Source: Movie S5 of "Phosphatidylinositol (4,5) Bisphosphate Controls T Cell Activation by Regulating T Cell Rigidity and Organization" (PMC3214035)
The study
The authors change the level or location of the membrane lipid PIP2 in primary mouse T cells, mainly by overexpressing isoforms of the PIP2-making enzyme PIP5K, and film the T cells as they meet antigen presenting cells (APCs).

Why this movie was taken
It is a representative example of one overexpression condition. A 5C.C7 TCR transgenic mouse T cell, retrovirally transduced with the PIP2-binding sensor PLCδ PH-GFP and non-fluorescent PIP5K γ90, is filmed with CH27 B cell lymphoma APCs carrying 10 µM MCC agonist peptide, at 37°C. The paper describes time-lapse epifluorescence with DIC on top and, below, a top-down maximum projection of 21 GFP planes 1 µm apart in rainbow false colour (blue low, red high). The two sample frames seen here show only grey DIC, so the GFP panel may be missing from this file. Frames are 20 s apart; 37 frames, about 12 min. No clock or scale bar is visible in the sample frames, and the cells are not labelled.

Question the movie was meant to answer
With extra PIP5K γ90, where in the T cell is the PIP2 sensor found over time, before and after contact with an APC, and how do the cells' shapes and contact change?

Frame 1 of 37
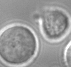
A T cell finds antigen by crawling over antigen presenting cells. When its TCR, here 5C.C7, recognises MCC peptide on the MHC class II of a CH27 B cell, it normally spreads actin-rich lamellae over the partner and builds an immunological synapse within a few minutes. PIP2 in the inner leaflet of the plasma membrane supports this in two ways: it is the substrate PLCγ cleaves into IP3 and diacylglycerol, and it anchors regulators that tie actin to the membrane. Extra PIP5K γ90 should raise PIP2 production, and the experiment asks how that changes sensor location and cell coupling. The PH-GFP sensor is not visible in this view, so shape and contact must carry the reading.

No synapse has formed yet. The large, round cell with smooth cytoplasm is probably the CH27 cell, and the smaller, granular cell is probably the T cell, though neither is labelled. A narrow gap separates their membranes, and neither cell is flattened toward the other. The smaller cell is already asymmetric: a small process or bleb sits off its side, near the larger cell but not clearly touching it. It could be a probing protrusion or a trailing uropod; only movement will tell. Part of a third cell lies nearby.

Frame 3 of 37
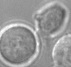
The smaller cell, probably the T cell, is now probing and has made what looks like its first edge contact with the large, presumed CH27 cell. It did not approach steadily: it first drew back, widening the gap and losing its side process, then returned within about 20 s and elongated. Such quick reversals fit actin-driven crawling rather than drift, since the large cell stayed in place.

The end of the T cell nearest its neighbours has lost its sharp border and grades into a faint, flat zone, probably a thin lamella pushed out by actin polymerisation. That would bring TCRs within reach of peptide–MHC. A small knob has reappeared on its flank away from this front, so the first process was transient, and neither probe nor uropod is settled. The third cell has also moved closer, so the T cell may be reaching toward either partner. The touching faces are not yet broadly flattened, so coupling is not established.

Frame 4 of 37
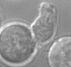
The T cell has committed to the large, presumed CH27 cell, turning an edge touch into a broad contact within one 20 s interval. Its body has swung forward and pressed along the partner's flank, and over the lower part of the interface the bright border between the cells has faded, as expected when membranes are closely apposed. A small ruffle at the lower contact edge suggests the T cell is still extending membrane around its partner.

Actin polymerisation probably drives this spreading, while LFA-1 binding to ICAM-1 holds the membranes together; TCR engagement is likely but not shown. The T cell has also polarised, with its bulk at the interface and a narrower, uropod-like end pointing away. The flank knob has gone, so it was probably a transient protrusion rather than the uropod. The third cell remains separate from the T cell's body. Extra PIP5K γ90 has therefore not prevented initial coupling here, but whether the contact lasts, and where PIP2 lies, remain open.

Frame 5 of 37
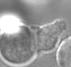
The T cell is turning its early contact into a tight, face-to-face couple, the shape expected of a forming immunological synapse. Its interface has straightened and widened within 20 s, and the bright boundary has thinned to a fine line, so the membranes now appear closely apposed along most of the face. A thin membrane sheet bridges the upper corner and a pale strip borders the interface on the presumed CH27 side; both probably reflect lamellae spreading over the partner, though the strip could be the B cell deforming.

The T cell has also swung its narrow end round until it points almost directly away from the partner, aligning its long axis with the contact. Actin spreading at the front and myosin contraction at the rear could produce this. The elongated rear persists, so the cell has not rounded up. A glaring, out-of-focus object hides part of the B cell but not the interface. Neither TCR signalling nor PIP2 location can be read here.

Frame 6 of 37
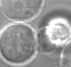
The couple has survived its first full interval after forming: the T cell still lies broadly against the presumed CH27 cell. The face is less clean than before, though. The fine line between the membranes has become a wider pale band, strongest in the upper half, and the thin sheet bridging the upper corner is no longer distinct. The T cell may have drawn back lamellae there, as actin-driven edges often do while a contact is remodelled, but a focus shift could also widen the band. The partner's flank now looks rounder, so any earlier deformation was probably slight or temporary.

The T cell's lower border is smoothly curved, which might reflect rounding up. A bright, out-of-focus body, probably a cell floating above, now hides its rear, so the uropod-like end cannot be followed. Another large, smooth cell, probably a second CH27 cell, has come to rest against the first. Its abrupt arrival suggests settling or drift rather than crawling, and it does not visibly touch the T cell.

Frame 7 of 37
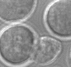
The couple holds, but the T cell is remodelling its contact. With the overlying cell gone, the T cell has shifted down its partner's flank, and the interface has moved with it. Along the lower part the presumed CH27 cell's smooth rim is lost in a ragged, folded zone, probably T cell ruffles or lamellae overlapping it, while the upper part of the rim stands clear again beside a small bright fold. This supports the earlier hint of retraction at the upper corner: actin-driven spreading may now favour the lower side, although pushing by neighbours could also have moved the cell.

The T cell's rear is now a short, blunt wedge, so the narrow, uropod-like end has been drawn in, as often happens when a T cell stops crawling after antigen recognition. That does not prove TCR signalling here. Another large, smooth cell, possibly the floating one now settled, lies along the T cell's flattened upper side, but a narrow gap remains without clear coupling.

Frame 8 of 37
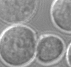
The T cell has rounded up while staying attached to the presumed CH27 cell. Its blunt rear wedge and flattened upper side have become one smooth curve within 20 s, so little front-to-rear polarity remains. Loss of crawling polarity with more even cortical tension would explain this. In other T cells, rounding often follows the TCR calcium rise, but that cannot be read here. Release from crowding may also contribute, because the large cell along its upper side has moved away.

The ragged zone on the lower interface is gone and the partner's rim is smooth there, so the suggested lower-side spreading was not sustained. The cells now meet along a shorter, cleaner face with a cleft at each end, and only a small fold remains near the upper corner. The T cell has probably withdrawn its overlapping lamellae, although a focus shift, suggested by its brighter rim and smoother interior, could hide thin sheets. Another cell now lies close to its rear without clear coupling.

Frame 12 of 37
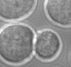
The T cell has stopped crawling and holds a stable couple with the presumed CH27 cell. Over these 80 s it keeps its rounded shape and never regrows a uropod-like end, even as the focus changes, so the rounding is real. The cell near its rear also leaves without coupling.

The contact still adjusts. Its face tilts as the T cell sits lower on its partner's flank, then straightens in the last 20 s as the T cell swings back up. Both cells now look flattened along a compact interface, as adhesion working against cortical tension would produce. The bright patches along it could be folded membrane or simply edge optics.

The small fold at the T cell's upper corner persists throughout, now as a short projection beside an open cleft. This suggests a local, probably actin-supported ruffle or leftover lamella, so the earlier withdrawal was incomplete. With extra PIP5K γ90, the contact has lasted nearly three minutes, but PIP2 location remains unreadable.

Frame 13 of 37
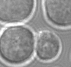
The T cell keeps its grip on the presumed CH27 cell while that partner gains a second neighbour. The large, smooth cell above, probably another CH27 cell, has pressed down onto it. Within 20 s their point-like approach has become a broad, flattened face, and the partner's top is pushed slightly inward. B lymphoma cells often clump through LFA-1 and ICAM-1, so this is probably homotypic adhesion or crowding rather than anything the T cell drives.

The T cell's own interface stays in place, and its bright patches have evened into a continuous pale band. Their disappearance favours edge optics or short-lived folds over a lasting structure. The fold at the T cell's upper corner has drawn back from the cleft into a compact knob against its body, suggesting a retracting ruffle. The T cell remains rounded, with no new uropod, so coupling tolerates this jostling. Neither signalling nor PIP2 location can be read here.

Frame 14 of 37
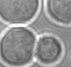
The T cell keeps its couple with the presumed CH27 cell and appears to close the contact at its upper corner. The cleft that separated its knob from the partner is gone. The interface now runs as a narrow, fairly straight line between two sharp corners, tilted so that its upper end leans toward the T cell. The T cell may have spread its edge back onto the partner, with actin and adhesion sealing the gap, or the partner may have rolled against it. The thicker rims and dark inner margins show a focus change, which could also hide the knob and sharpen the corners, so retraction of that ruffle is not established.

The T cell stays rounded without a uropod, and the pair shifts together, as firmly attached cells would. The upper B cell keeps its flattened face on the partner while sliding sideways, so that adhesion is also holding. PIP2 location remains unreadable.

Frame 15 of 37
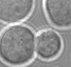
The T cell keeps its couple with the presumed CH27 cell but pivots up its partner's flank, bringing the tilted interface upright within 20 s. The partner barely moves, so the T cell is probably repositioning on a held contact rather than being carried with it. The line between the membranes has faded to a pale grey band. This could mean closer apposition, but the sharper T cell interior shows that focus has changed too.

The T cell's upper shoulder is no longer smooth: a thick, uneven fold runs from the contact corner to a small peak. This is probably an actin-supported ruffle, and it weakens the idea that the earlier knob had been lost for good. A large neighbouring cell has moved close to that shoulder, so crowding could contribute, but no broad contact forms.

The upper B cell rolls sideways and its flattened face on the partner shrinks, so their adhesion is looser than the T cell's couple.

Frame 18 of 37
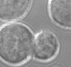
The T cell keeps its couple with the presumed CH27 cell for nearly five minutes while its membrane stays active at the upper contact corner. Over this minute the thick shoulder fold broke into separate knobs, shrank to a small bright point at the corner, then re-formed as a short ridge jutting from it. Such turnover within 20 s fits actin-driven ruffling. The large neighbour has moved off and the ridge remains, so crowding does not explain it.

Just beyond the ridge, the T cell's rim has become faint while its lower rim stays crisp. That local loss suggests thin, uneven membrane, although cell tilt could contribute. The interface briefly sharpened, then blurred into a broad grey zone; the rims at its lower corner, joined at first, end with a small notch between them, so that edge may have loosened slightly.

The couple drifts sideways together, but the T cell also pivots: it first edges up its partner's flank, then slips back by about 10° in the last 20 s, so the contact again leans toward the T cell at its top. Adhesion must allow this sliding without release. The T cell regrows no uropod, and PIP2 location remains unreadable.

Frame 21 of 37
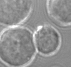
The T cell keeps its couple with the presumed CH27 cell, now for more than five and a half minutes, while pivoting up its partner's flank. The interface swings through upright until its upper end leans toward the partner, reversing the earlier tilt. As the T cell rises, the partner settles slightly the other way, so the pair probably rotates about a held contact.

The broad grey zone has become a crisp, continuous line between two sharp corners, bowed slightly into the partner. The T cell may be stiffer than the B cell or pushing on it; the focus shifted midway, so the sharpening alone does not show tighter apposition.

The T cell's corner ridge never disappears: it briefly thickens along the shoulder, then gathers into a compact knob joined to the corner by a small bead. Its persistence over this minute suggests a maintained, probably actin-supported fold that changes shape, rather than repeated new ruffles. The rim beyond it is still faint, and no uropod has regrown. PIP2 location remains unreadable.

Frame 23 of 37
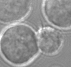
The T cell keeps its couple with the presumed CH27 cell, now past six minutes, while its corner fold spreads away from the contact. Within 20 s the compact knob becomes a thick crescent along the T cell's shoulder. It then breaks into a beaded, uneven band reaching over the top of the cell, where the rim had been faint. This supports the idea of thin, folded membrane there. Actin-driven ruffling is likely, though small blebs or the cell rolling could look similar. The large neighbour also closes in on this shoulder, but the crescent forms mainly on the side facing away from it, so crowding alone is a weak explanation.

The crisp interface has blurred into a pale band on the T cell side, and the partner's face now looks flat rather than indented, so the earlier bowing was temporary. The interior and rims have changed too, so tilt or focus may contribute to the blur. The contact still leans toward the partner at its top, no uropod has regrown, and PIP2 location remains unreadable.

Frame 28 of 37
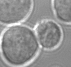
The T cell has held its couple with the presumed CH27 cell for about eight minutes while still moving its contact over the partner. It first slips down until the interface is upright, then swings back up, mostly within one 20 s interval, so the top again leans toward the partner. The partner stays nearly in place, which suggests that adhesion lets the T cell pivot without releasing it.

The beaded shoulder band collapses within 20 s to a bright point and faint folds, and the T cell then gathers membrane into a thick ridge jutting from the upper contact corner. This recurrence at one site supports an actin-driven ruffle at the contact edge more than random blebbing. The T cell's outer shoulder rim is now continuous, so its earlier faintness was temporary or due to tilt; only the top remains uneven.

The broad grey interface zone narrows to a line with a bright lower corner. Closer apposition is possible, but so is less tilt. No uropod has regrown, and PIP2 location remains unreadable.

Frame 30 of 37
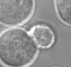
The T cell keeps its couple with the presumed CH27 cell, now for nearly nine minutes, while its upper contact edge opens and then bridges the gap. Within the first 20 s it leans a few degrees further over the partner and a cleft opens at the upper corner. The ridge now lies along the T cell's own shoulder as an uneven, beaded band, while the lower corner stays attached. In the next 20 s a thick wedge of membrane spans the cleft and broadens against the partner. Actin-driven protrusion with integrin adhesion could produce this, making the ridge a working contact edge rather than a leftover fold, although the cell rolling could also press it back.

In that second interval the T cell probably also rises onto its partner. Its rim contrast reverses while the partner's does not, taking on the pattern of the cell that floated over the pair at frame 6, and the two cell centres come almost a tenth closer in projection. It looks much smaller, but measured to the membrane edge itself it is only about 5% narrower, so little true contraction is needed. No uropod has regrown, and PIP2 location remains unreadable.

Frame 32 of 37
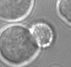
The T cell keeps its couple with the presumed CH27 cell, now for more than nine minutes, and stays drawn up close over the partner. Its centre is about a sixth nearer the partner's centre in projection at frame 31 than at frame 28, and its rim keeps the reversed contrast while the partner's does not, so it is probably still lifted above the focal plane and partly overlapping the partner. The membrane wedge that spanned the cleft shortens into a compact triangle within the first 20 s and stays seated at the corner as the cleft narrows. Contraction or inflow of the bridging membrane, held by integrin adhesion, could pull the edges together, although the cell riding up could shorten the wedge in projection too.

The T cell's size barely changes across the interval, by a few percent either way, so no real contraction is shown. Its rim ends beaded, perhaps as small folds or blebs, while its upper interface fades into a grey zone.

The upper B cell presses against the partner, then separates, leaving a clear gap. Their contact was therefore weaker or more transient than the T cell's couple, which persists. No uropod has regrown, and PIP2 location remains unreadable.

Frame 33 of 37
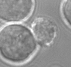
The T cell stays coupled to the presumed CH27 cell, now for more than nine and a half minutes, but it probably settles back from its raised position over the partner. Its rim loses the reversed contrast and fades, as expected of a cell dropping into the focal plane, and the two centres move apart by almost a tenth in projection. It does not pivot: the pair shifts together and the T cell keeps the same bearing on its partner's flank.

The contact may loosen at its edges as this happens. The membrane wedge no longer sits as a solid triangle at the upper corner; its bright remnant lies on the T cell's side, and the partner's smooth rim reappears along the upper interface. At the lower end, the T cell's edge stops short of the partner, leaving a dim notch. Local loss of integrin adhesion or weaker actin support could peel back these edges, but the change in height would also unmask the partner's rim, so real opening is uncertain.

The T cell's wider outline returns with the change in height, further evidence against true contraction earlier. The upper B cell presses a broad face onto the partner again, so its separation was brief. PIP2 location remains unreadable.

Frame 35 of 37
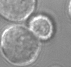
The T cell has kept its couple with the presumed CH27 cell for more than ten minutes and now swings sharply over its partner. In the first 20 s it keeps its bearing while its lower edge comes to lie against the partner again and the notch closes. In the next 20 s it pivots by nearly 20°, the largest single swing since it rounded up, and ends leaning over the partner with its upper corner seated on a short, continuous face. The loosening suggested at frame 33 was therefore not the start of detachment. Adhesion must hold while it lets the contact slide, perhaps with actin renewing its edges, although the neighbours' movement could also have pushed the cell.

The membrane wedge fades, then only a bright patch remains at the upper corner, so it has probably shortened or flattened. The T cell again looks smaller and round with reversed rim contrast and comes closer to the partner in projection, as if lifted again. Here every cell's rim contrast has changed too, so a focus shift contributes and contraction is not established. No uropod is evident.

The upper B cell's broad face on the partner narrows and then parts, again a less durable contact than the T cell's. PIP2 location remains unreadable.

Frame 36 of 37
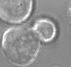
The T cell keeps its couple with the presumed CH27 cell, now for more than ten and a half minutes, but gives back part of its swing. Within 20 s it returns several degrees down the partner's flank and moves outward by about a tenth of the distance between the cell centres, while the contact stays closed. The face is about as long as before, cutting straight across an otherwise round cell, as adhesion working against cortical tension would produce. The T cell's own bright rim is lost along this face and replaced by a row of pale patches, possibly small folds, with no gap opening between the cells.

The patch at the upper corner has become a thick, hooked ridge with its tip toward the partner. Its return at this site again favours locally maintained, probably actin-supported membrane, so the wedge's earlier fading was not lasting loss. The rest of the rim has smoothed, so the scalloping was short-lived or a focus effect.

The upper B cell moves down at the same time and may have nudged the pair, so the shift need not be the T cell's own work. No uropod has regrown, and PIP2 location remains unreadable.

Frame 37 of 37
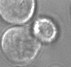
The T cell ends the movie still against the presumed CH27 cell, about 11 minutes after coupling, but the upper part of its face now looks like a free edge. Within 20 s the row of pale patches disappears and a dark cleft runs down the upper part of the former interface, leaving only the lower part close to the partner. The hooked ridge no longer reaches toward the partner; it has become a thick mass along the T cell's own facing side. The T cell may have peeled back its upper edge and gathered that membrane, through weaker integrin adhesion or actin-driven retraction. However, the cleft is no darker than the fringe that surrounds the T cell's free rim, and the centres have hardly moved apart, so this edge could equally have lifted or rolled above the partner without a real gap.

This need not be detachment, and the movie stops before that can be tested. With extra PIP5K γ90, this cell formed a lasting couple whose edge kept remodelling, without clearly regrowing a uropod. Without a matched comparison or visible PH-GFP, neither the enzyme's effect nor PIP2 location can be judged.

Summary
A T cell normally finds antigen by crawling and probing; TCR recognition of peptide–MHC then drives actin spreading and integrin adhesion, with PIP2 feeding PLCγ and helping to tie actin to the membrane. Here the smaller, granular cell, probably the T cell, began beside a large, presumed CH27 cell, touched it at about 40 s, and spread into a broad contact by 1 min (frame 4). By 80 s the couple was face to face, with a narrow rear pointing away. The T cell drew this rear in by 2 min and was rounded by 2 min 20 s (frame 8), without clearly regrowing a uropod.

The couple then lasted to the end at 12 min, but it was not static. The T cell repeatedly pivoted along its partner's flank, by about 30° between frames 18 and 29 and by nearly 20° more in one interval (frames 34–35), and kept remodelling a fold at the upper contact corner. That fold bridged a cleft at 9 min 40 s (frame 30), when the T cell probably also rose over its partner for about a minute before settling back (frame 33). The contact edges seemed to open at 10 min 40 s, were closed by 11 min 20 s, and the upper edge looked free again in the last frame.

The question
The movie answers only the shape and contact part. PH-GFP is not visible in any frame, so PIP2 sensor location before or after contact cannot be judged. For shape, a polarised, probing T cell goes from first touch to a face-to-face couple within 40 s (frames 3–5), loses its uropod-like end (frames 7–8), and holds a compact contact for about 11 min while it pivots and its edge ruffles. With extra PIP5K γ90, this cell therefore could still form a lasting couple. Rounding is not peculiar to the enzyme: in the study's sensor-only movie (S1), the T cell also takes in its tail and rounds up, about eight frames after contact. Whether the enzyme changed coupling or edge stability remains unknown from single cells, and TCR signalling is not shown.

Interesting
First, the T cell keeps or rebuilds a fold at the upper contact corner (frames 15–36). This may mark local actin assembly, perhaps fed by PIP2. Another γ90-overexpressing cell (Movie S13, with TCRζ-GFP) also carries bright folds or knobs at its contact corners. The recurrence is fairly certain; the mechanism is a guess. Imaging F-actin with PH-GFP, then inhibiting Arp2/3, would test it.

Second, the T cell pivots on its partner without detaching (frames 15–35). A small adhesive core with a labile periphery could explain this. I am sure of the pivoting but not of the edge openings, because the notch at frame 33 appears as the T cell changes height and the last cleft is no darker than the fringe round the free rim. Mouse CD4 T cells lacking γ90 show increased LFA-1 adhesion and conjugate formation (PMC4865508), so extra γ90 might loosen adhesion; this movie cannot show it. Three-dimensional imaging of LFA-1 and both membranes, with LFA-1 blockade, would help.

Third, the T cell looks smaller late on (frame 15 versus frames 30 and 37). Measured to the membrane edge it is only about 10% narrower, and the change comes with reversed rim contrast. At frames 30–32 the partner's contrast stays normal while the two centres draw up to a sixth closer, so I favour the T cell riding up onto its partner; at frames 35–37 a focus shift contributes. Modest cortical contraction is not excluded. Volumetric membrane imaging, with and without myosin inhibition, would separate these.

